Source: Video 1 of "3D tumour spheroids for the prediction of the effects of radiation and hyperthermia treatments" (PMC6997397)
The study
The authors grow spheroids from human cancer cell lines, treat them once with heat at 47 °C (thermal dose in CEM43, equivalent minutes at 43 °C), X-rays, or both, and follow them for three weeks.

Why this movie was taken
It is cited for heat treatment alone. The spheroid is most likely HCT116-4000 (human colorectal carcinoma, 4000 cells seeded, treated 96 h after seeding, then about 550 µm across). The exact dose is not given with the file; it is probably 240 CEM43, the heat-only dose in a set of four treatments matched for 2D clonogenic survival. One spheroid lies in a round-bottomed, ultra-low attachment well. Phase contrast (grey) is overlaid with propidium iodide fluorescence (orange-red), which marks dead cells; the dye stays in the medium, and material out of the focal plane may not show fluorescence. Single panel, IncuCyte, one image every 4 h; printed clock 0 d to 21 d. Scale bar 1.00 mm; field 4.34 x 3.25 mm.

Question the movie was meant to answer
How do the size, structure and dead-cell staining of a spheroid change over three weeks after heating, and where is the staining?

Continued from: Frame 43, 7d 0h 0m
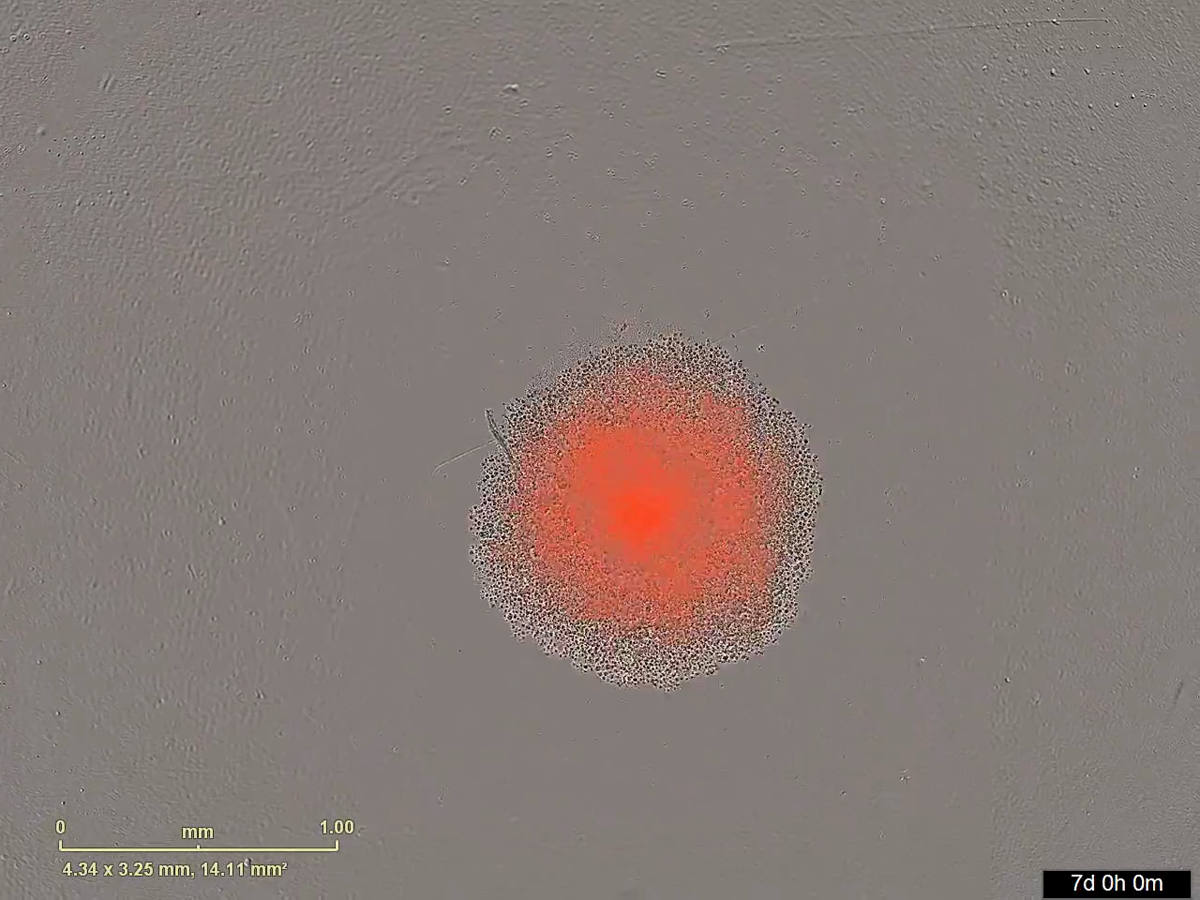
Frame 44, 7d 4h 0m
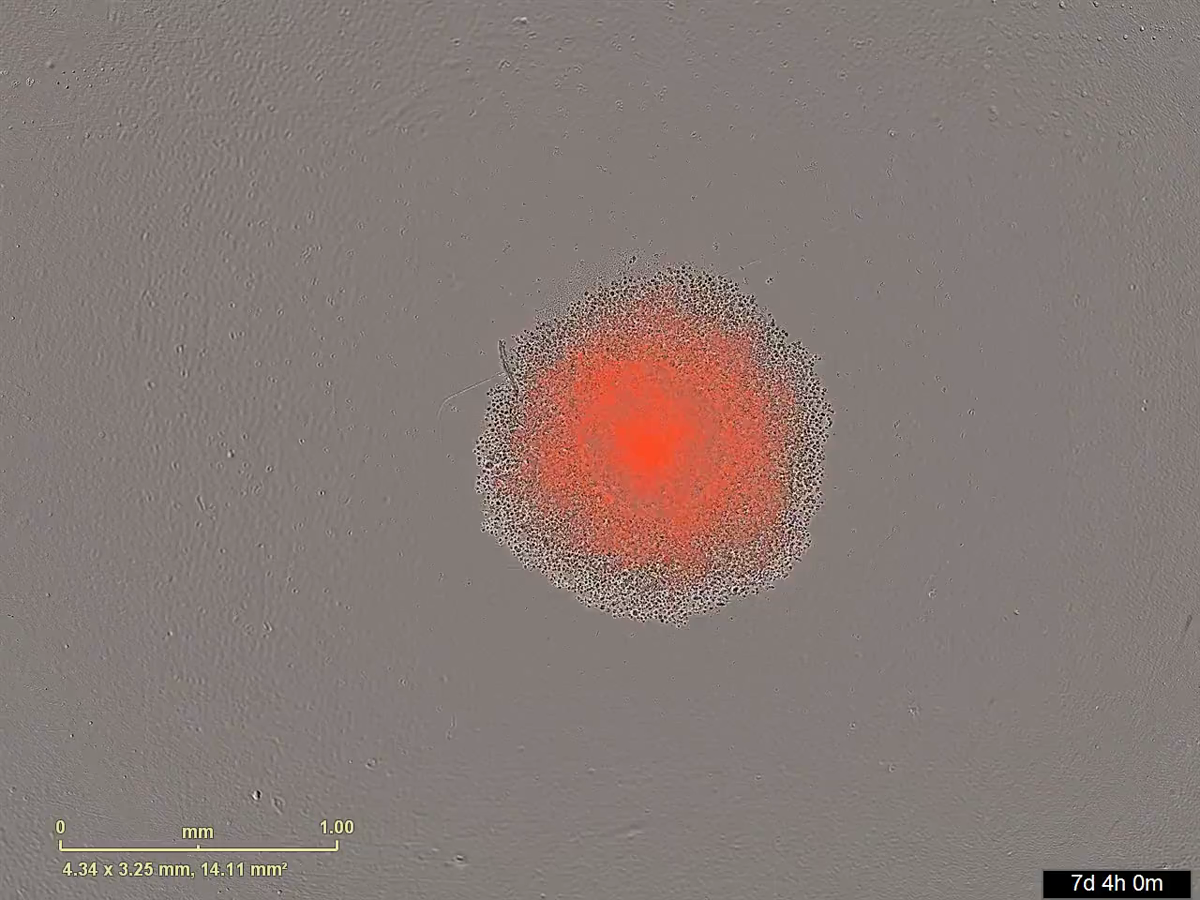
The dying, loosened spheroid does not measurably change over these 4 h. The body moves about 0.24 mm across the field, but the fibre at its edge and marks elsewhere on the well shift with it, so the plate was repositioned and the cells did not migrate. Its width stays at 1.25–1.3 mm, and the propidium iodide area keeps its bright centre, mottled surround and lobed edge. Small differences in brightness are too slight to indicate new deaths.

The cells keep their arrangement through this shift, with the fibre still in its notch and a fine dusting of particles still along one side. Residual adhesion, matrix or sticky debris may bind the heap, though gentle handling could also explain this.

Many weakly stained margin bodies are roughly 10–20 µm across, the size of whole cells, whereas the dusting is finer and probably cell fragments. My earlier suggestion that the collar was fragmenting therefore should not be extended to this whole margin, but cell-sized bodies could still be survivors or corpses that have lost stainable nucleic acid.

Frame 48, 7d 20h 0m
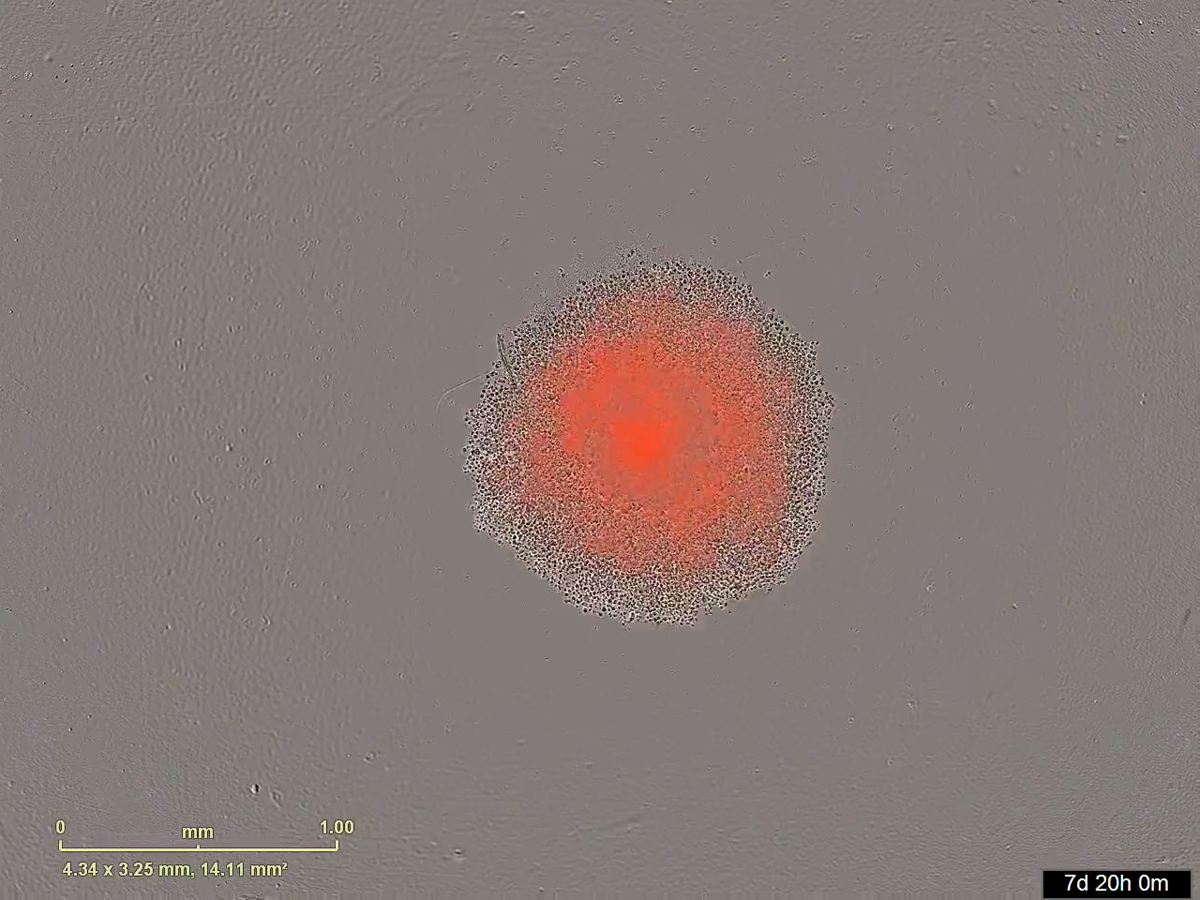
The loosened spheroid keeps spreading, but only slightly and on one side. Below the fibre, the margin advances about 30–40 µm, two to four cell widths, while the fibre and most of the remaining outline hold their places. Overall width reaches only about 1.3–1.35 mm, hinting that expansion is slowing, although 16 h is short for a rate. Most of the advance appears between 12 and 16 h of this day and then persists, which suggests a small group of loosely attached cells shifting outward rather than steady growth of the whole margin. Local division of survivors remains possible, as no individual division can be seen.

Propidium iodide keeps its bright centre and mottled surround with no clear new wave of staining; its small changes in texture and brightness are too slight to interpret. The advancing edge remains weakly stained and granular, without a compact rim. Most heat-induced membrane failure therefore probably occurred earlier, and whether any margin cells are alive is still unresolved.

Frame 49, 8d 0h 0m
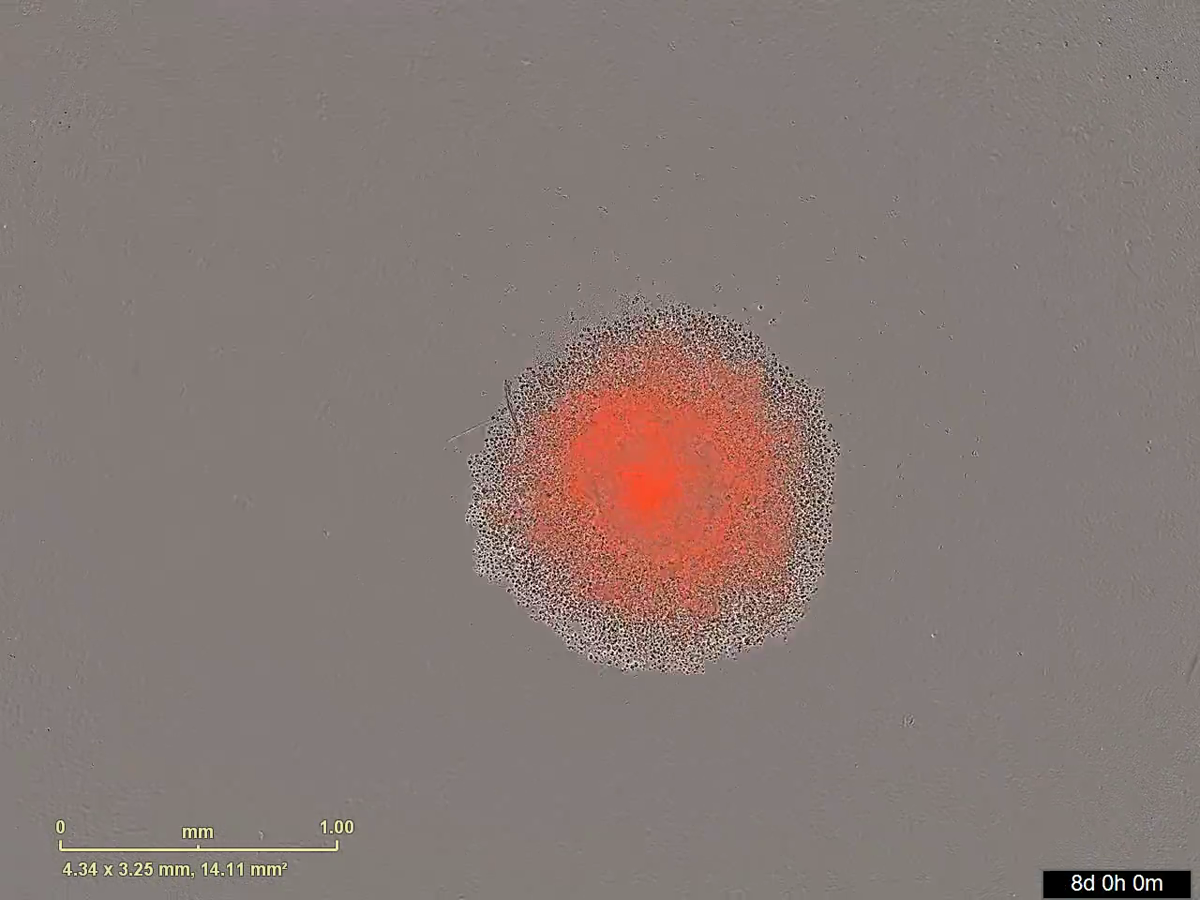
The loosened spheroid shows no measurable growth, shedding or new wave of membrane failure over these 4 h. It moves about 0.17 mm across the field, but the fibre at its edge and isolated marks on the well move equally, so the plate was repositioned again and the cells did not migrate. Its width stays at about 1.3–1.35 mm, and the step in the margin below the fibre persists, so that earlier advance lasted but has not visibly continued.

Propidium iodide keeps its bright centre, mottled surround and lobed edge; a slightly paler patch beside the centre is too small a change to interpret. The cell-sized bodies at the margin remain loosely packed and weakly stained. Holding the same arrangement through a second displacement makes some residual adhesion or sticky matrix a little more likely, though dead cells simply resting at the bottom of the well could do the same. Four hours is too short to exclude slowly dividing survivors.

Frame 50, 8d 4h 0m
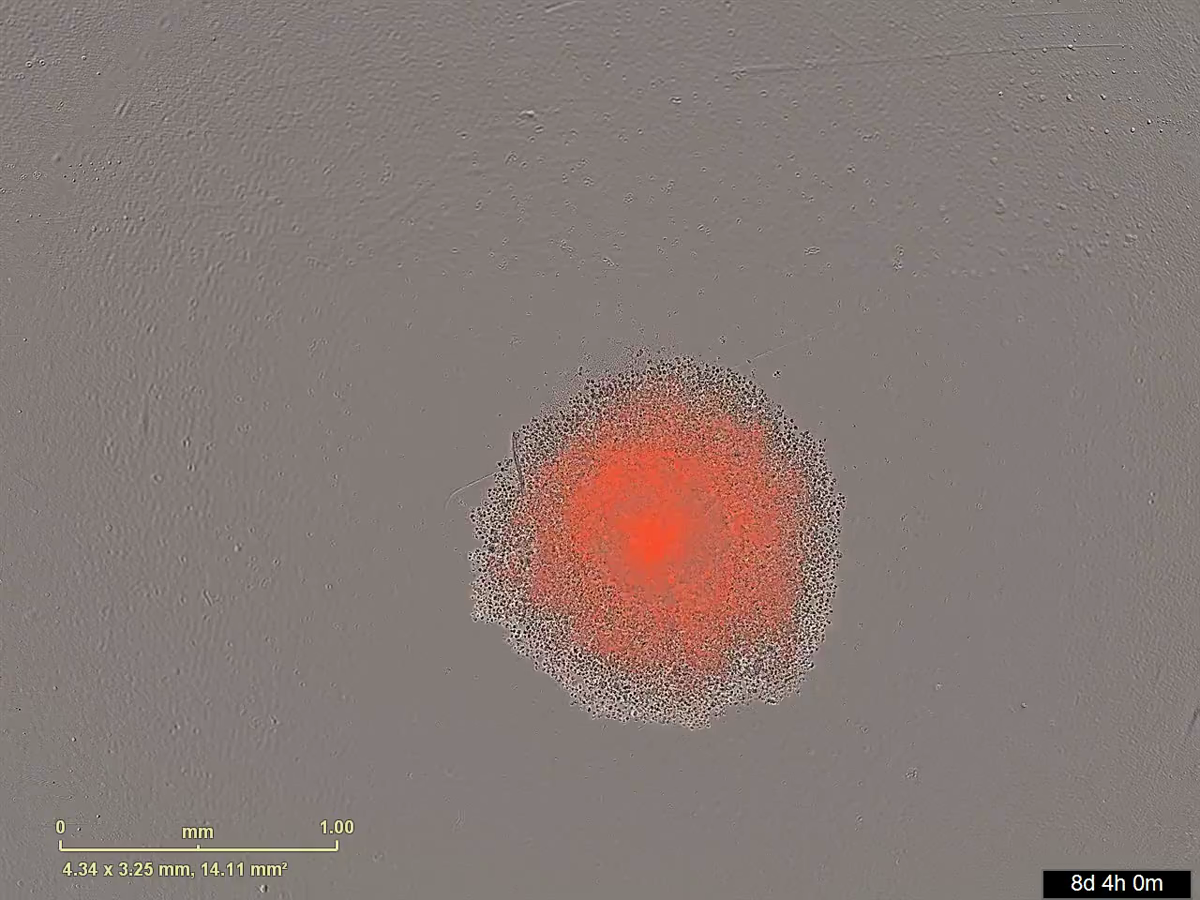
The loosened spheroid shows no measurable overall growth or loss of cells over these 4 h, but a small group of cells near its lower margin now stands out by its weak stain. The group is roughly 0.1 mm across, and its propidium iodide signal falls over these 4 h to well below that of heap material at the same distance from the centre. Dead cells moving aside, or survivors beginning to accumulate there, could explain it; it has no clear boundary yet.

The body lies about 0.19 mm away from its earlier place in the field together with the fibre at its edge, so this is a third repositioning and not migration. Width stays near 1.35 mm, and the earlier step below the fibre remains. The edge facing away from the dusting looks slightly reshaped, by no more than a few cell widths, which could be a few loose cells settling after the move.

Propidium iodide keeps its bright centre, mottled surround and lobed edge. The paler zone around the centre is still present and continues to dim slowly, faster than the material outside it, so it is probably more than a difference in focus, although its cause is not visible. No new wave of staining appears. The margin's weakly stained, cell-sized bodies could still be quiescent survivors or corpses with little stainable nucleic acid.

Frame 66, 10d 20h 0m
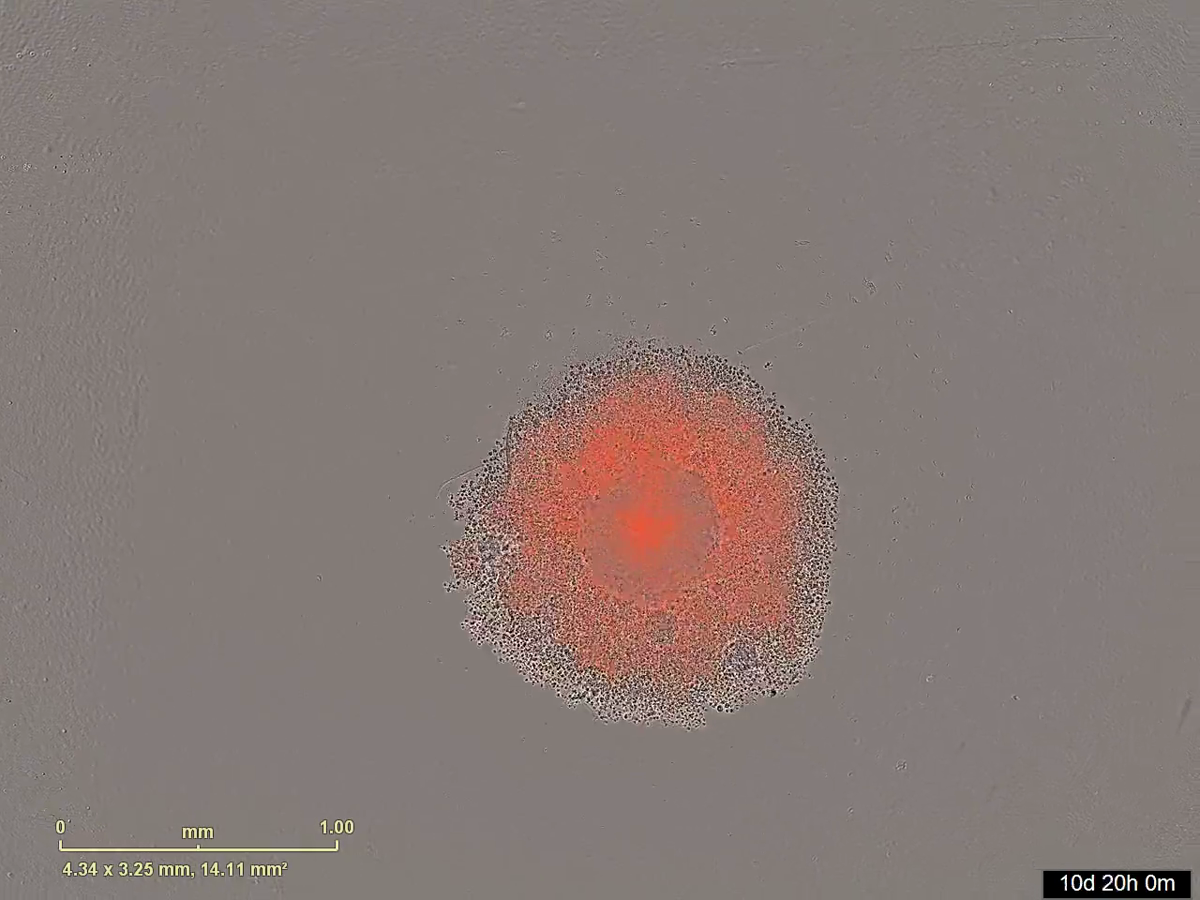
Small pockets of weakly stained cells are now organizing within the heap, giving the first plausible sign of surviving cells, though not proof. The weakly stained patch near the lower margin keeps its place and its low signal while the dead material beside it brightens, and from about day 10 it rounds into a close-packed body about 0.12 mm across. Another patch lies below the fibre, where the edge bulges roughly 50 µm farther while most of the outline barely moves. A third, below the centre, loses stain from about day 9.5. Local division would explain growth and packing together, but dead cells loosening or rearranging could mimic it.

Around the bright centre, the paler zone develops gradually into a smoother disc about 0.5 mm wide. Its stain falls by roughly 30% while the material outside loses only about 10%, so from about day 10.5 it is dimmer than its surroundings. Its size matches the original spheroid, so it may be a cohesive remnant exposed as its covering thins, or a new mass of survivors.

Propidium iodide summed over the heap fades only slightly, perhaps as nucleic acids degrade, with no new wave of death evident.

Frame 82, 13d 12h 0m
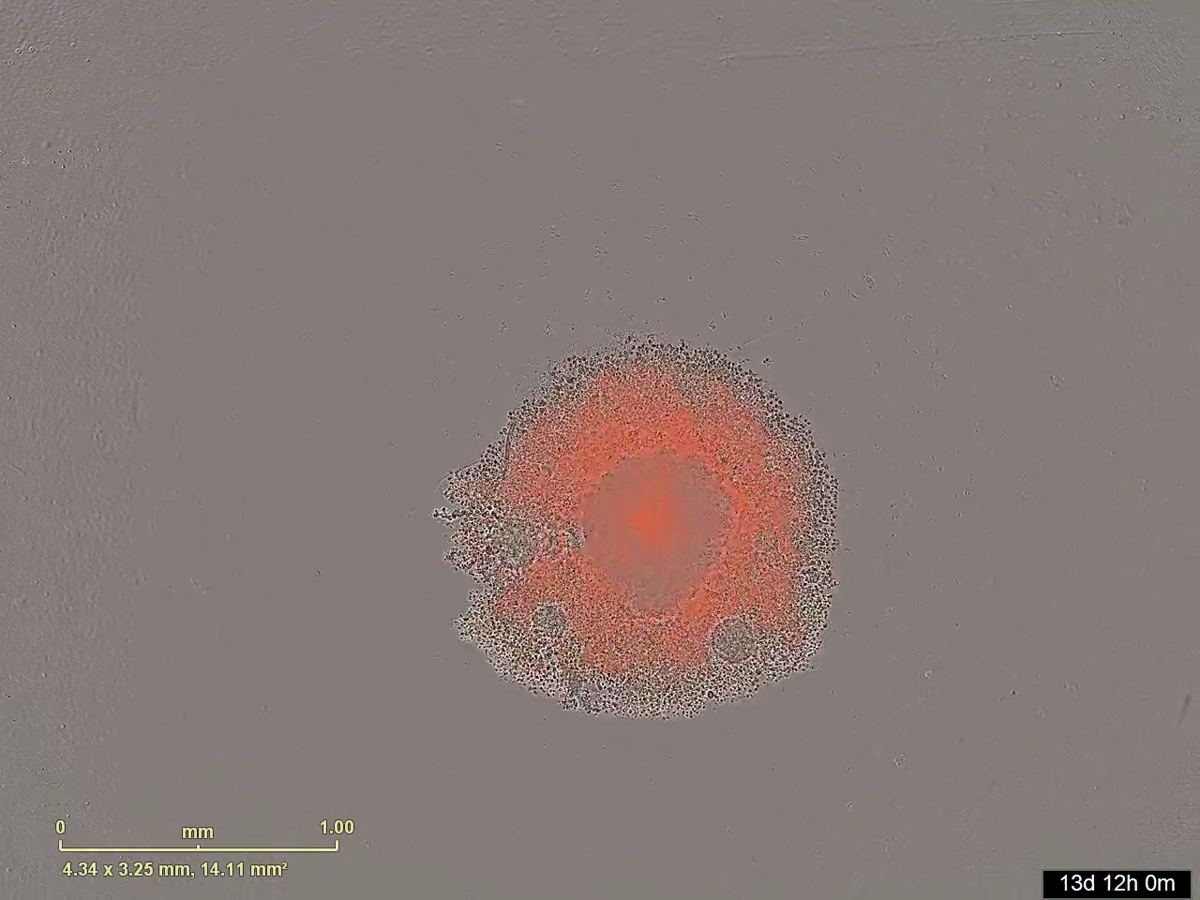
Surviving cells are now very probably regrowing as compact spheroids inside the loose heap. The nodule near the lower margin rounds up and grows from about 0.13 to 0.17 mm between about days 11.5 and 13.5, roughly a doubling in volume if spherical. That is slower than the 19.5 h doubling reported for HCT116 monolayers (PMC5805969), so division alone could supply it. A second sharpens farther along that margin. Such rounding requires renewed cell-cell adhesion and cortical tension, which dead debris would hardly produce.

The central disc enlarges from about 0.5 to 0.55–0.6 mm. Around day 12 the nodule below it is lost as a separate body; the disc gains a bulge there that later broadens, suggesting fusion of living aggregates. Below the fibre, a weakly stained tract reaches inward almost to the disc.

The heap barely widens, so growth mostly occurs within it. Propidium iodide persists in the surrounding dead material but weakens over the disc; its central glow could be a necrotic core or overlying dead cells.

My "cohesive remnant exposed" explanation of the disc is now less likely, and expecting regrowth as a rim was misleading.

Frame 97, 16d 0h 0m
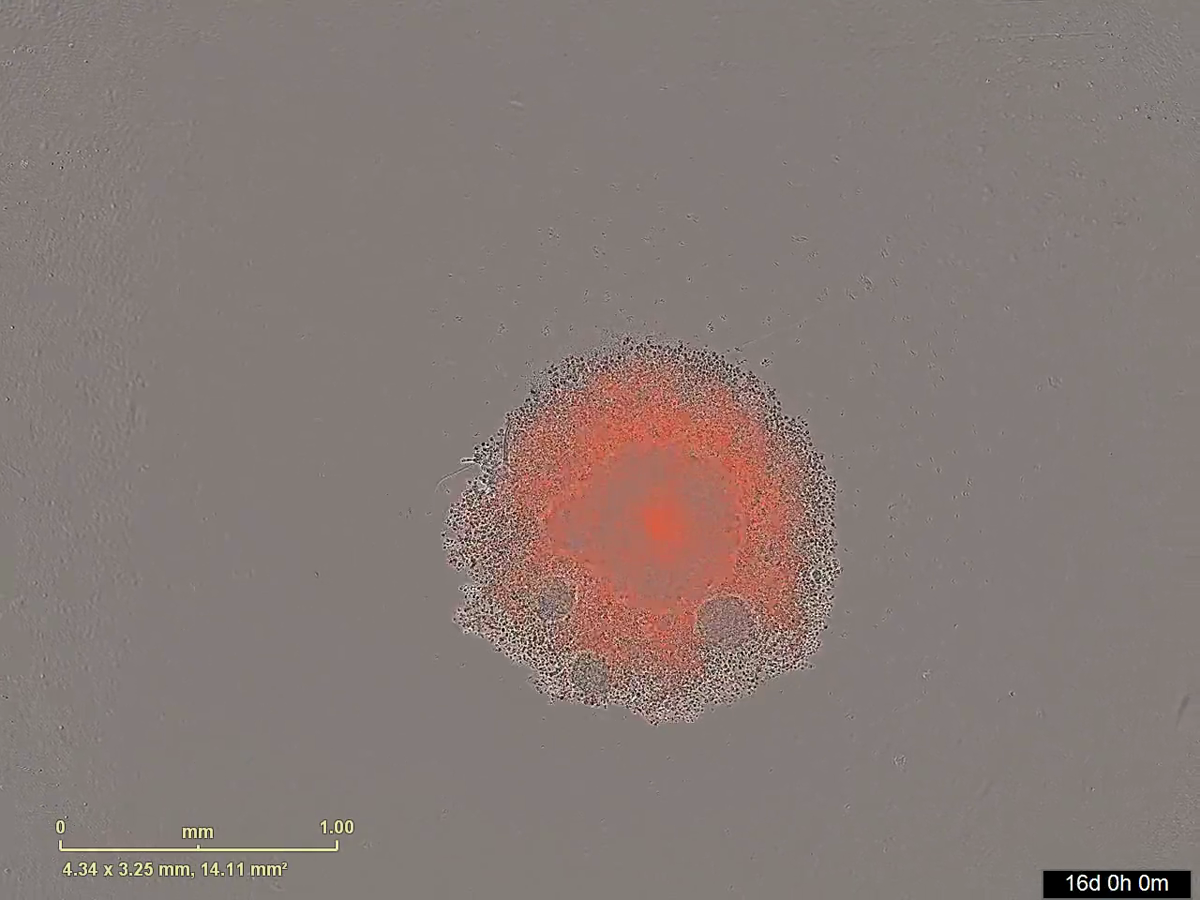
Surviving cells are assembling into a larger spheroid by fusing their aggregates as well as by growing. The weakly stained tract below the fibre, which now looks like the path of a nodule, resolves into a rounded body about 0.15 mm wide. It moves inward, meets the disc around day 14.5, and by about day 15 shares its outline. The resulting blunt point persists, stretching the disc to nearly 0.7 mm on that axis. Lasting continuity favours true fusion over overlap, probably through cadherin adhesion and tissue surface tension.

The largest separate nodule grows from about 0.17–0.18 to 0.2 mm, and two smaller ones become rounder and clearer. All three shift roughly 0.07 mm inward while the heap's outer edge barely moves, so they probably roll or sink down the curved well, although cell traction could help.

Propidium iodide remains in the surrounding dead material and closes over part of the vacated tract, suggesting displaced debris, not new death. The disc's bright centre persists, but its depth is still unknown.

